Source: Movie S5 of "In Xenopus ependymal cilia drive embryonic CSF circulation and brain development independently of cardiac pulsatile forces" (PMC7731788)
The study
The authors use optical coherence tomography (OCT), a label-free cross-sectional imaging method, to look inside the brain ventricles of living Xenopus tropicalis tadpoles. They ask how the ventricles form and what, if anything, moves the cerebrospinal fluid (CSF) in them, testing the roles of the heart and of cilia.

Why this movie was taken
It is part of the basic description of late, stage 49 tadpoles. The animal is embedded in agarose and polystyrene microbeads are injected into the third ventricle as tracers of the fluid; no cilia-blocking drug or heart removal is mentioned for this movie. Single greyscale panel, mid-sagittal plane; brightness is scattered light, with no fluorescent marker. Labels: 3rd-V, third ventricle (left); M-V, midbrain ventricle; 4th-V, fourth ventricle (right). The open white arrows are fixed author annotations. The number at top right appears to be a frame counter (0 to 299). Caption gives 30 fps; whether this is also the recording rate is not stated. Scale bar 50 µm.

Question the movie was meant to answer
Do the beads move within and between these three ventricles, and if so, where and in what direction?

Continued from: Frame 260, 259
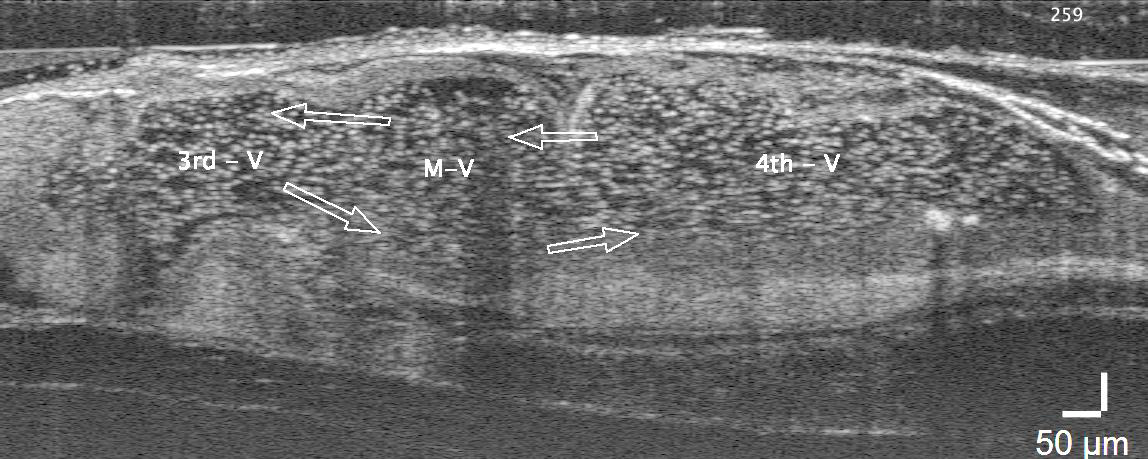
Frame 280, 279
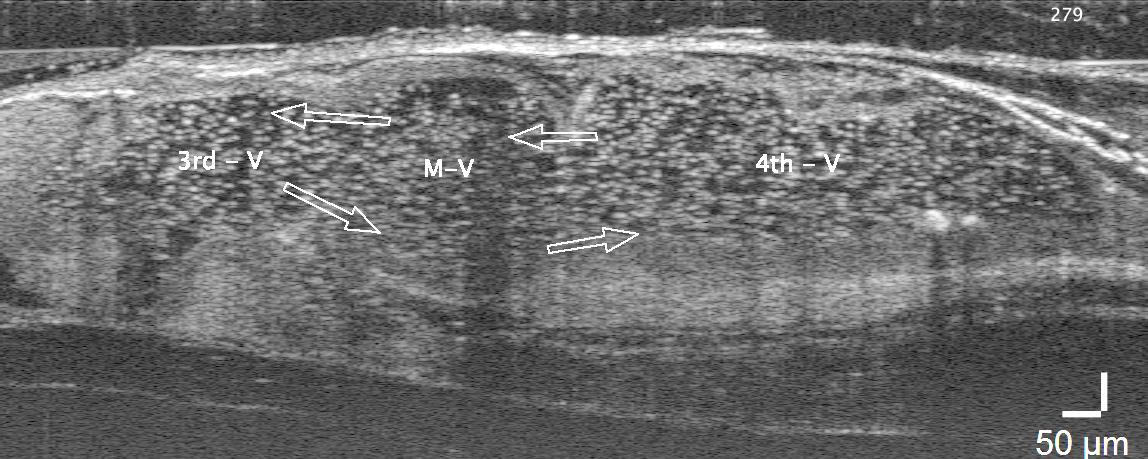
The circulation holds its pattern and the brain stays at rest, with landmarks within about a micrometre. The bead-poor patches at the front of the thickened roof come and go where the headward stream beneath the choroid plexus meets the smaller cell behind the fold and both turn toward the floor. Fluid crosses this place at about 5 µm per frame, so beads there are replaced within a few frames while the flow itself stays put. That explains a recurring place with ever-changing beads.

Tailward flow along the hindbrain floor, about 3 µm per frame, and headward flow under the plexus and fold both continue, so the two limbs of the loop remain in balance.

The roof stream ahead of the midbrain quickens at 273, 18 frames after 255, so the rhythm in fluid speed persists although the brain does not move visibly. The plexus openings return to view without any tissue displacement. The midbrain pocket stays bead-poor.

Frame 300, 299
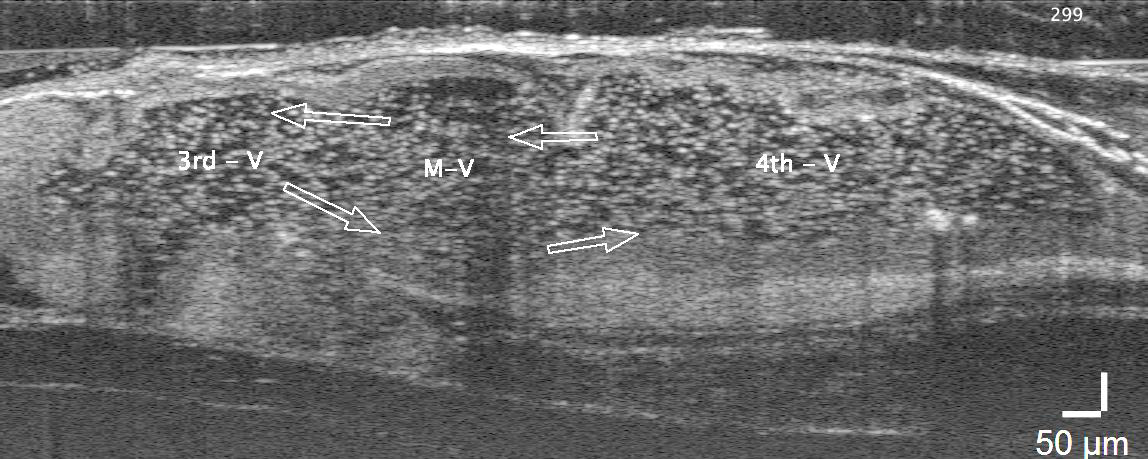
The CSF is still circulating in the same directions when the movie ends: tailward along the hindbrain floor at about 3 µm per frame, headward beneath the choroid plexus at about 6, under the fold, and over the roof into the third ventricle at 3.7. The roof stream quickens once more at 291. Its maxima have recurred every 18–19 frames almost throughout, disturbed mainly by the second brain movement. This is probably the heartbeat, or another body rhythm such as throat pumping; the beating organ is out of view.

The brain stays at rest to within about 1.5 µm, and nothing shifts near 286. A dark patch above the floor at 296–299 lies over a fixed shadow in the tissue, so shading probably exaggerates it; the bead pattern around it keeps moving tailward.

Steady opposed streams with a small pulse on top suit cilia as the main drive and the heart as a modulator, but nothing in this movie separates them. The midbrain pocket has stayed bead-poor to the end.

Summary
The tadpole's third, midbrain and fourth ventricles form one CSF space, narrowed but not closed by a fold between midbrain and hindbrain. From clock 0 to 299, fluid circulates through it in a stable two-way pattern. A deep layer runs tailward along the floor (about 3 µm per frame in the hindbrain, up to 6 in the midbrain), rises at the rear of the fourth ventricle and returns headward beneath the choroid plexus (5–6), under the fold (about 1.7) and over the roof into the third ventricle (about 3.5). If recording was at 30 fps, this is roughly 50–190 µm/s. No chamber fills or empties because the two layers balance.

Two things modulate the flow. The roof stream ahead of the midbrain pulses by about 20% every 18–19 frames without reversing during quiet spells. Twice, peaking at 69 and 200–201, the whole brain slides about 10 µm tailward and recovers over some 20 frames; the roof stream nearly stalls, then surges.

The driver is not tested here. Motile cilia are needed for normal CSF flow in Xenopus laevis (PMC3848805). In the authors' companion movies, circulation persists after cardiac ablation, and beads around the fourth-ventricle choroid plexus almost stop after nickel chloride. That points to cilia as the main drive, though nickel is not specific to cilia.

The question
Yes. Beads move within and between all three ventricles: headward in the dorsal layer and tailward in the ventral layer, as the authors' arrows state. Individual beads can be followed headward from the fourth to the midbrain ventricle and from there to the third, and a few tailward from the third to the midbrain ventricle. From midbrain to fourth ventricle, the deep stream was too fast and dim to follow single beads, but the pattern moves tailward. Within the fourth ventricle, a large cell under the choroid plexus and a smaller, opposite cell behind the fold meet and turn toward the floor. Similar dorsal–ventral opposition was seen in the aqueduct of Xenopus laevis (PMC3350447), and similar cells in younger Xenopus tropicalis (PMC6470164).

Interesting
First, the 18–19-frame pulse is about 98 per minute at 30 fps, close to the 110–140 beats per minute reported for Xenopus tropicalis hearts (PMC5307353). The rhythm is clear; its cardiac source is likely but unproven, since throat pumping could do the same and a companion stage 49 tadpole showed it only weakly. Simultaneous heart recording, or this measurement before and after heart arrest, would decide.

Second, the pocket beneath the midbrain roof stays bead-poor from 0 to 299. A similar crescent appears in the companion bead-injected tadpole, where no membrane crosses that site before injection, so a poorly exchanged recess is more likely than a closed cavity. Smaller tracers and three-dimensional OCT would test this.

Third, the openings in the fourth-ventricle roof flicker from frame to frame while tissue beside them is still, probably because blood cells cross choroid plexus vessels. Stopping the heart should abolish the flicker. The two brain slides are 131 frames apart, too rare for a heartbeat; paralysis would show whether they are muscle contractions.

